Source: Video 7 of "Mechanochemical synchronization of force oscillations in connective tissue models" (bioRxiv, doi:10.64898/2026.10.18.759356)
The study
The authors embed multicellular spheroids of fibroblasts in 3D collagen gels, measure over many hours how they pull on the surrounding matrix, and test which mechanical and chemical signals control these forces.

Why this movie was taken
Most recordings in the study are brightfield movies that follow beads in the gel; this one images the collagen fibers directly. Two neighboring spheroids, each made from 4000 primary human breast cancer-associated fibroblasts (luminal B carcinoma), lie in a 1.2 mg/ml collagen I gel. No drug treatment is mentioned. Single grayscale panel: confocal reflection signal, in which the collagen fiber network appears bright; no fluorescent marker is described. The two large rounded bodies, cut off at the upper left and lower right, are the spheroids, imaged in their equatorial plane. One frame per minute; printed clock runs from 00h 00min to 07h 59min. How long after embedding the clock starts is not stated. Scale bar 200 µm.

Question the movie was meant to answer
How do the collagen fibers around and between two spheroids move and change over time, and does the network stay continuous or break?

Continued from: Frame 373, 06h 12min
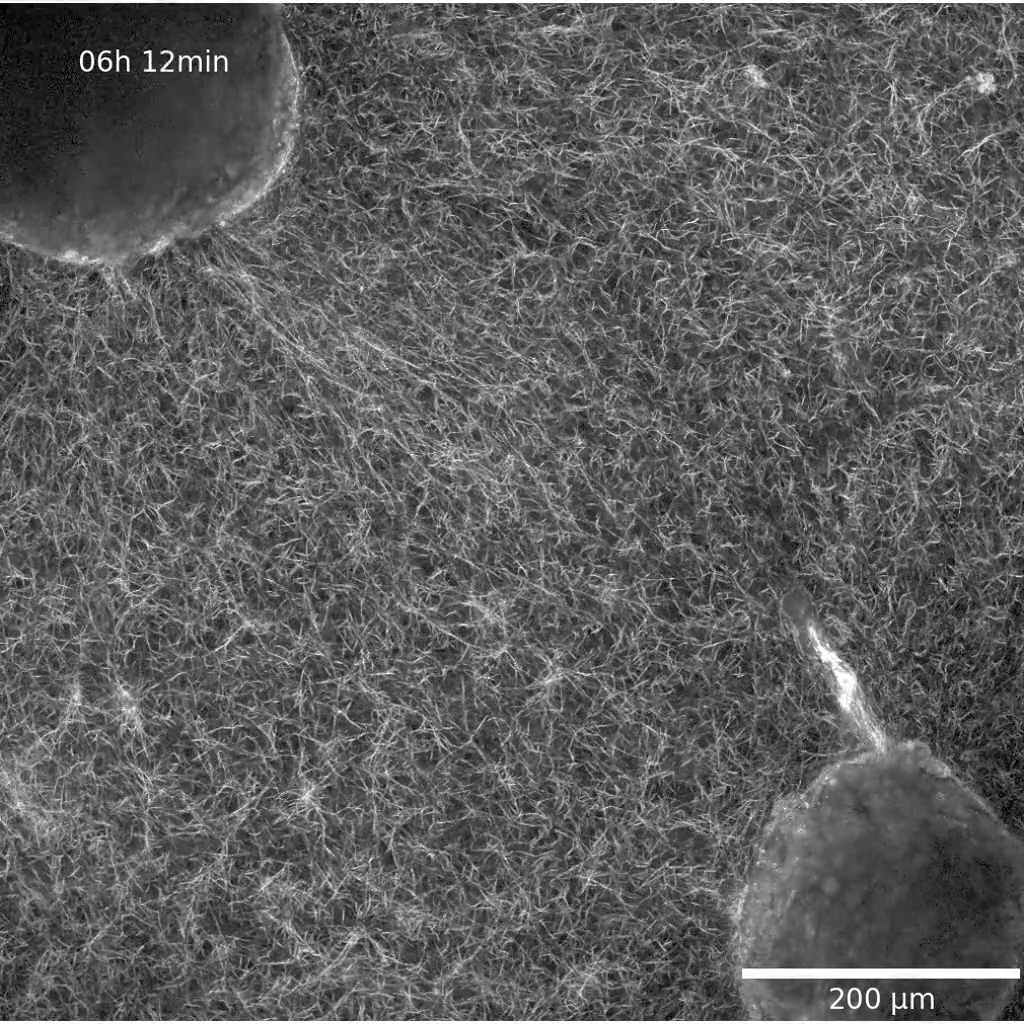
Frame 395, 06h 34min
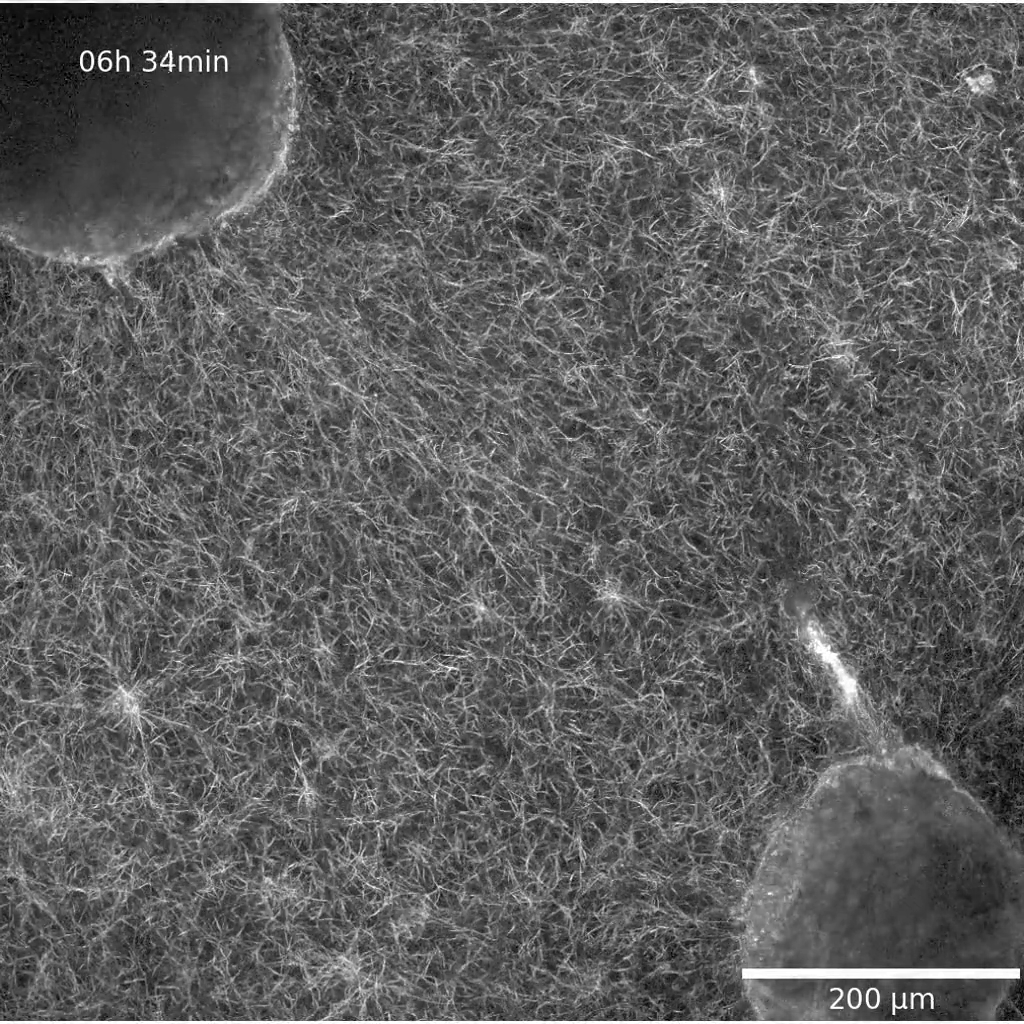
The fibroblasts probably keep the matrix under tension, but this interval gives little evidence of further tightening. The upper spheroid's fan gradually loses its long, straight fibers near the border, while stars brighten or appear across the gel, including one midway between the spheroids. Vertical drift explains both better than relaxation, since the border shows no outward recoil and the star left of the lower spheroid stays within about 3 µm. The fan gain I noted at 06h 12min may therefore have been partly a favourable section.

On the lower spheroid, the strand's bright part shortens from its base, where thinner, hazy fibers still reach the border, and the adjoining edge settles a few micrometres inward. The strand could be stretching or fraying there under load, but a base tilting out of plane is as likely; I see no detachment. Its rounded cap holds position, so the presumed leading cell is not advancing. The fiber-poor zone ahead of the cap darkens again, without a clear tear.

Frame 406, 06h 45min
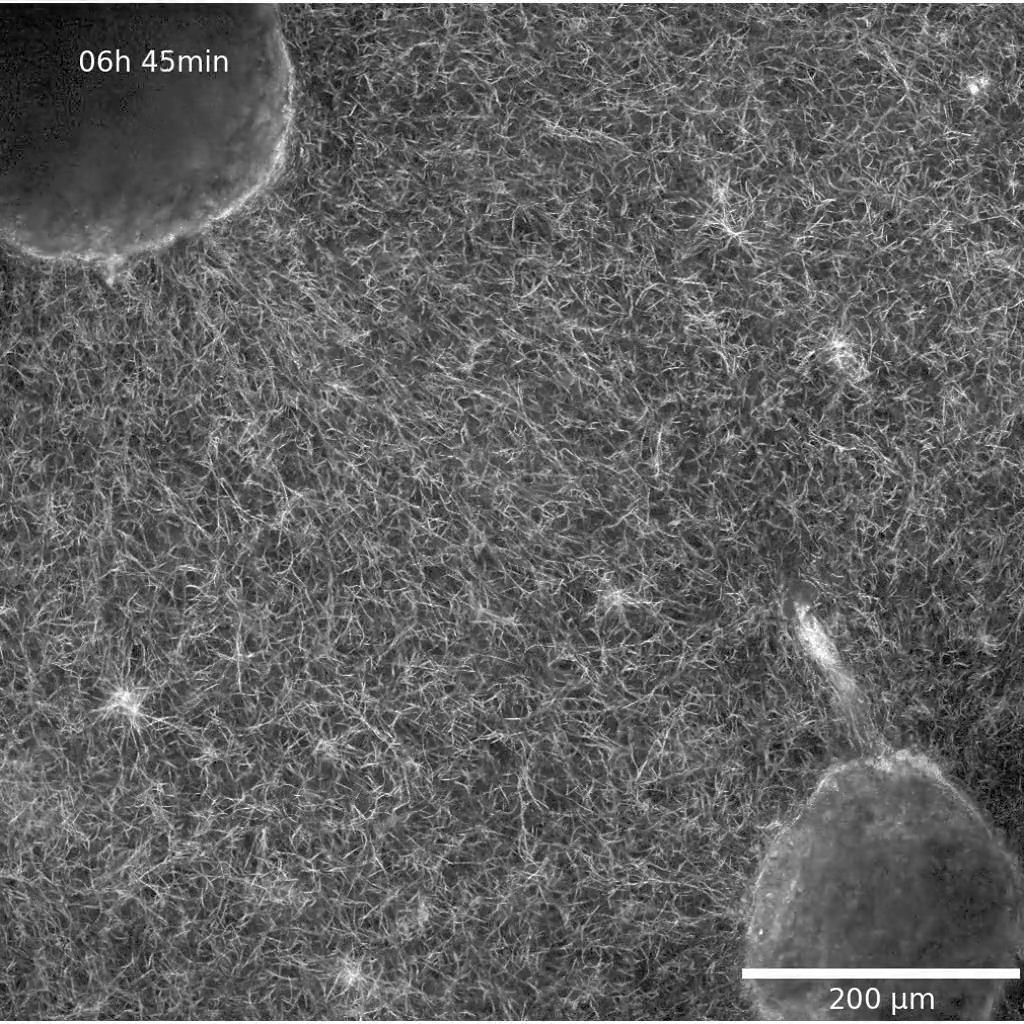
The lower spheroid's fibroblasts stay mechanically linked to the gel through their strand. Its base now shows as a band of roughly parallel fibers running unbroken to the spheroid border, which makes the fraying I considered at 06h 34min less likely than a base tilted out of plane. The brightest collagen dims and widens, and comes to reach roughly 10 µm farther outward, over the side of the rounded cap. Most of this happens within a few minutes around 06h 40min, when stars and fibers swap across the whole gel. A section through another level of the same bundle therefore explains it better than a leading cell gathering collagen, and the cap itself does not clearly advance.

For the same reason, the loss of long straight fibers in the corridor is poor evidence of relaxation. No outward recoil accompanies it: the gel around both spheroids moves by about 1 µm or less, mostly as one piece. Both spheroid borders lie a few micrometres inward, consistent with compaction or this same section change. The star left of the lower spheroid barely moves, and fibers partly cross the dim zone ahead of the cap again, arguing against a tear.

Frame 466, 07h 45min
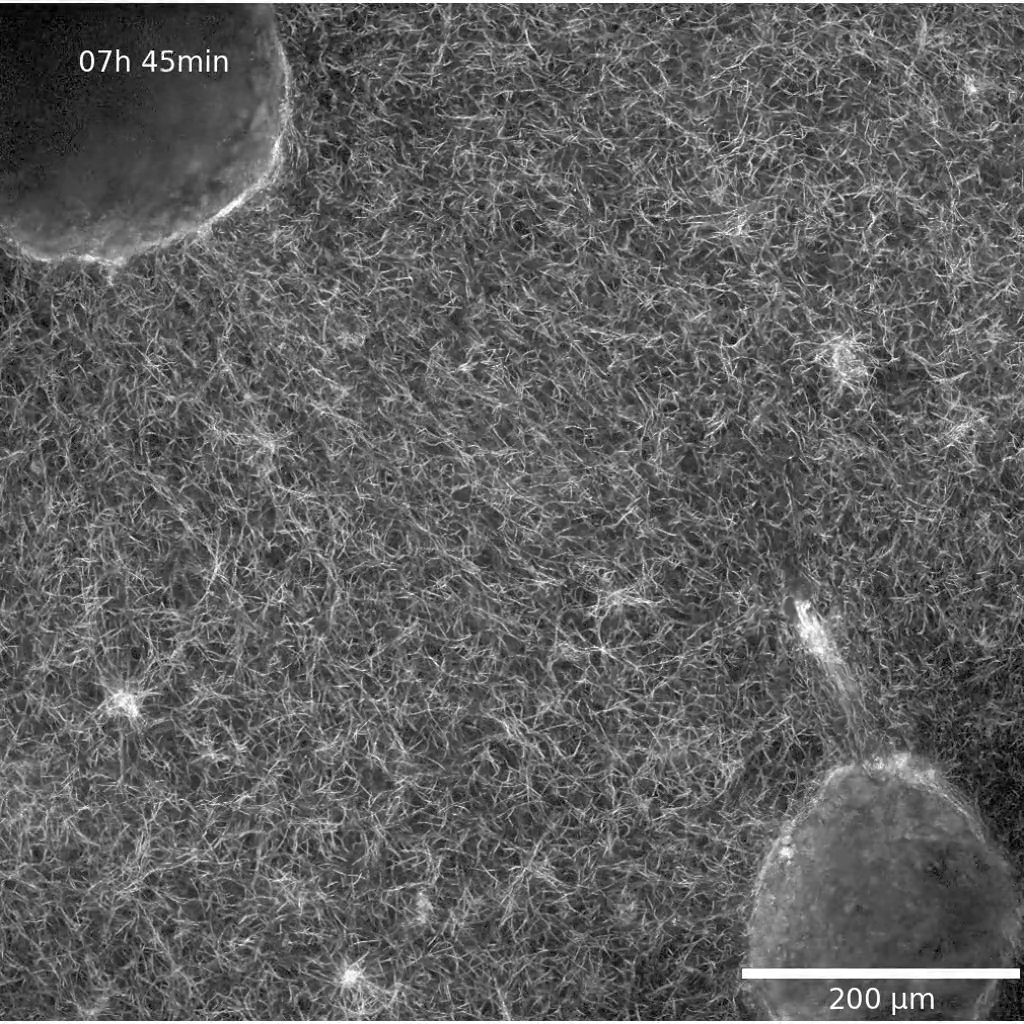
The fibroblasts of the upper spheroid release and then rebuild their pull once more. From about 06h 50min to 06h 59min the gel on all its visible sides springs outward by about 2 µm; over the next 20 minutes it returns most of the way, while gel on the near and facing sides of the lower spheroid first moves about 1 µm toward that spheroid. After about 07h 20min the matrix barely moves, so the network has come through another cycle without failing.

The upper spheroid also appears to be packing collagen against its surface. Along the facing flank, the reflective rim becomes brighter and more continuous, most clearly from about 07h 25min, while the border recedes a few micrometres. Collagen reeled in by contractile cells would do this, though a section cutting the edge differently could contribute. The fan now shows shorter fibers but keeps its diagonal orientation, so the loss of long fibers is probably drift.

The lower strand keeps its tip in place, while its base spreads into several fibers that still reach the spheroid. Load may be shared across more adhesions there, but another level of the bundle would look similar. The presumed leading cell becomes harder to make out without advancing. Fibers remain continuous across the corridor, with no tear.

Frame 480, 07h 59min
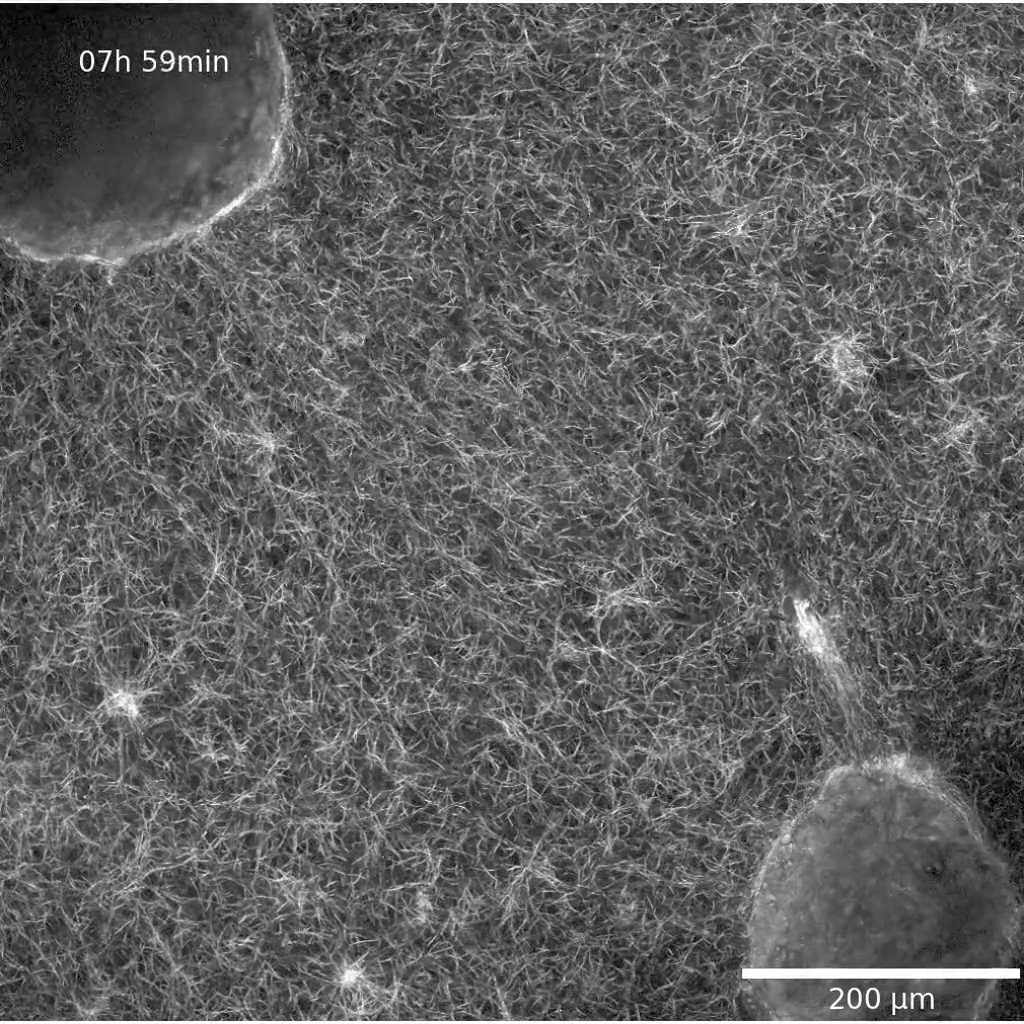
The fibroblasts maintain the remodelled matrix with almost no further deformation over these last 14 minutes: gel around both spheroids moves by only about 0.3 µm or less. The lower spheroid's strand keeps its bright tip in place and its spread base attached, and the upper spheroid keeps its reflective collagen rim. With no outward recoil, this fits steady or very slowly changing tension between releases, although holding still cannot by itself prove active pulling. A bright spot on the flank of the lower spheroid fades after about 07h 54min, probably a reflective cell or collagen knot leaving the section, since the border there does not move.

Across the eight hours, the spheroids haul the network in over the first two hours, farthest around the upper one, and then hold it while each repeatedly lets it spring back by 1–3 µm and pulls it in again. Fibers align toward the upper spheroid and a dense strand forms at the lower one, probably through actomyosin pull. The network stays continuous in this plane, with no visible tear and no dense bridge; breaks of single fibers, or outside the plane, would escape detection.

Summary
Cancer-associated fibroblasts probably grip collagen through adhesions and pull with actomyosin. At 00h 00min fibers are short, curved and randomly oriented, but gel moves toward both spheroids from the first minutes. By 01h 59min gel within about 100 µm of the upper spheroid has moved some 18 µm inward and gel 200–350 µm away about 8 µm; the lower spheroid pulls less. Displacement then levels off. From about 00h 17min on, the inward pull is interrupted by brief outward recoils of about 1–3 µm, lasting roughly 5–12 minutes, which are afterwards drawn back: clearest at the upper spheroid near 00h 20min, 02h 35min, 03h 42min and 06h 55min, and at the lower near 00h 25min, 02h 04min, 02h 58min and 05h 48min; both recoil near 04h 30min. Meanwhile fibers fan toward the upper spheroid (radial by 00h 44min), and a streak at the lower becomes a bright strand. Borders end roughly 10–25 µm inward, more on one flank of the lower spheroid, although the section drifted.

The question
Mostly answered. The fibers move in two ways: a net inward haul in the first two hours, then cycles of release and recovery about a plateau. Fibers near the spheroids and in the corridor align, while those far from both stay mostly random. Aggregates left of the lower spheroid move little because they are far from both surfaces, not because the matrix is still.

The network looks continuous in this plane through 07h 59min, with no tear and no dense bridge. The recoils are spread around the spheroid and largely reversed, which fits loss and recovery of force in an intact network better than rupture. The dim zone beyond the strand, clearest around 04h 22min, had mostly refilled by 05h 22min. Single-fiber breaks and out-of-plane ruptures would be missed.

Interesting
First, thousands of cells seem to relax together, about once an hour here. Spheroids of primary luminal B breast cancer cells show synchronised twitches too [PMC7192581]. I am confident of the recoils, not of their trigger, which this movie does not report; image calcium or myosin activity alongside the matrix.

Second, when one spheroid releases, gel beside the other often moves toward that other one (02h 35min, 02h 58min, 03h 42min). Force probably passes between them through the collagen. Confidence is moderate, because a small shift of the whole gel contributes; cut the corridor by laser and test whether the response disappears.

Third, the lower spheroid forms one dominant strand, with a smooth cap at 06h 12min. Bright collagen spreads outward along an existing grey streak whose end stays roughly fixed, while the base recedes with the spheroid, so a leading cell may anchor it. I am confident of the strand, unsure of the cell; label membrane, actin and nuclei. Fibers also turn over in the section faster during recoils, so contraction probably moves gel vertically as well, on top of abrupt field-wide steps (00h 49min, 06h 40min) that look like focus changes; volumetric imaging would separate them.

